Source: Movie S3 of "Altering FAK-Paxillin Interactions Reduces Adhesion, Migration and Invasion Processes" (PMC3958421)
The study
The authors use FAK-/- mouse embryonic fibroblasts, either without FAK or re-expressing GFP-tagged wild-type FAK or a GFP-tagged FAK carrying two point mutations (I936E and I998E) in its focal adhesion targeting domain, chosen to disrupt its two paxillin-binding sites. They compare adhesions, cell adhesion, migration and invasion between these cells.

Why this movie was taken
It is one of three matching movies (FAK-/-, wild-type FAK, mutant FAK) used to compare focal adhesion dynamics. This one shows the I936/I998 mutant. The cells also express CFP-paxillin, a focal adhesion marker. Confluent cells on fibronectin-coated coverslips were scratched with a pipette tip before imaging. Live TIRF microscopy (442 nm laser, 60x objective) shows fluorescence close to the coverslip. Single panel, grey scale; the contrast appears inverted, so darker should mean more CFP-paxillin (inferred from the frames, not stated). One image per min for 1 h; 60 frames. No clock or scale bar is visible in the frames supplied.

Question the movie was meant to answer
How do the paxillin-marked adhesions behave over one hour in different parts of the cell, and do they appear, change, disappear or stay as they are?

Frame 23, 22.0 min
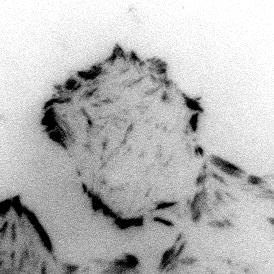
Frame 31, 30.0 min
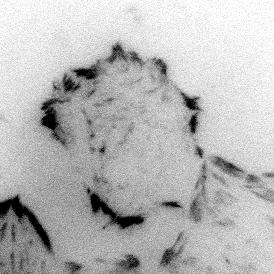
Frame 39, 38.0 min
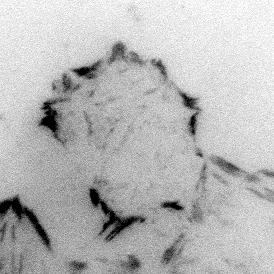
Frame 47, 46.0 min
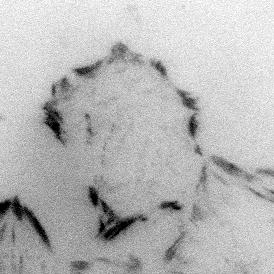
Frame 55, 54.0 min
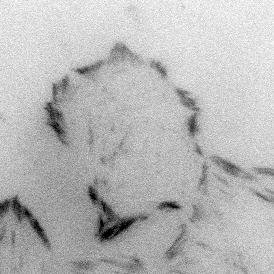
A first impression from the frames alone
The rear anchor grows outward as parallel fingers that then join into one oblique bar. Seen: the smooth rear band, which follows the margin until about 28 min, frays from about 31 min. Nearly parallel prongs lengthen away from the cell body, and by about 43 min the longest fill in to form one thick bar. Earlier, the same rear margin had moved forward. Known: rear adhesions of a migrating fibroblast usually slide inward or disassemble. Inference: paxillin is assembling at the outer ends, either under a small rear protrusion or along actin bundles that have split and realigned. This could mark loss of front-rear polarity once the tip has stalled. The growth is clear. Ownership by this cell is likely but unproven, because the margin is not visible.

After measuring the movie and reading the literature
Cell's rear anchor grows backward as fingers
In one crawling fibroblast whose front had stalled, the rear anchoring patch, which had been creeping forward, sent out thin spikes pointing backward that thickened over about ten minutes into one oblique bar; the cause was not tested.

One cell in one of three movies shows this, and the tests that would settle the cause (membrane, actin, neighbour labels, faster frames, more cells) cannot be run on it.

A crawling fibroblast normally loses or drags in its rear adhesions. Here the rear anchor first does so: between frames 1 and 29 its outer edge draws in about 26 px, roughly 4 µm. Then it does the opposite. At frame 31 a thin line ending in a dot appears outside the band, and a second prong lengthens from about frame 33. On both measured fingers the outer end moves about 20 px, or 3 µm. By frames 40-48 the prongs have filled in and the rear is a V with a thick oblique bar. Other adhesions shrink meanwhile, drift is sub-pixel and no frames repeat, so this is not an imaging artefact.

It is not pure addition. The inner segments of both fingers dim as the outer ones brighten, the old band loses 248 px while 431 px are gained, and total rear signal rises only about 14%, with clipping. A third outward point on the band retracted. Extension at the outer end is seen; how much is new assembly and how much redistribution is not resolved.

The front had stopped by about frames 22-25. The simplest reading is renewed protrusion at the former trailing edge, led by spikes whose adhesions mature and merge. Realignment along actin bundles is a serious rival, and an underlapping neighbour is possible because haze hides the margin. Polarity loss is only a suggestion: the cell does not reverse within the hour.

Neither other movie repeats it (0 of 2). One shows a rear spike that extends and then retracts, the other in-place enlargement.

The paper's text describes rear disassembly only. Its t0/t60 overlay contains the rear bar in green, while insets hide the rear in the time panels. Fig. 4A also labels this cell FAK-/-, not the I936/I998 mutant, and assigns the other two movies differently from text and legends. The effect should not be attributed to the mutant.

Both parts are known: FAK-depleted fibroblasts that halt the front and protrude at the original rear (PMC7463699), and filopodial adhesions that elongate, stop, widen and merge (PMC4167701). What remains new is a live, adhesion-level view of one such rear: a new case of a known kind.

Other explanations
1. Actin realignment: the margin-parallel band reorganises along oblique stress fibres with little membrane protrusion, paxillin being redistributed. About 28%. For: parallel fingers; inner segments of both fingers dim as outer ones brighten; old band loses 248 px. Against: a thin line with a distal dot spans about 10 px of adhesion-free ground within one frame; this needs membrane there, though it could be an existing retraction fibre or lamella. No actin label, so not tested.
2. Fingers belong to an underlapping neighbour. About 14%. For: ground behind the band is as hazy as the cell (80-95 against 70-90 grey levels), so a neighbour may lie there. Against: fingers start continuous with this cell's band and lengthen away from it; neighbour adhesions below fade in place. Not testable without labels.
3. Artefact (drift, focus, bleaching, rescaling). About 3%: drift sub-pixel, no repeated frames, other adhesions lose area while this gains.
4. Outer ends fixed and only the inner part lost (the first reader's refuter): excluded as the sole cause, outer ends move about 20 px on 2 of 2 fingers.
5. Effect of the I936/I998 mutant: not supported; Fig. 4A labels this very cell FAK-/-, and n = 1.

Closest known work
Nearest: PMC7463699 (opened). Some FAK-depleted Rat2 fibroblasts polarised, migrated, failed to retract the tail, then halted the front and protruded at the original trailing edge. Same: front stall, then outward growth at the former rear, in FAK-deficient fibroblasts if Fig. 4A is right. Differs: phase imaging of mass and outline in spreading cells, adhesions only in fixed cells; here the rear had retracted about 4 µm first.
PMC4167701 (opened): filopodial shaft adhesions elongate, stop, widen and merge. Same: thin line, elongation, halt, merging. Differs: leading edge of spreading cells, beta3-integrin, membrane label, growth from tip toward the cell.
PMC2910478 (search abstract only): filopodia and trailing actin networks at the leading edge.
PMC3958421 (source): plots the end state only.
Left as new: only the live, adhesion-level course of the rear outgrowth, in 1 cell.

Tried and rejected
Footprint reuse: high raw overlap but shifted controls nearly as high, so not claimed. Rear/front intensity ratio rises from 0.39 to 1.21 (frames 28-49) but mainly because the front fades, so not used. Automatic search for new adhesion components over 15-frame lags finds the rear event near (230,110) in frames 31-46 but also many ordinary events in all three movies, so it does not single it out. Front-position readings after frame 50 are unreliable because the front sinks below threshold.

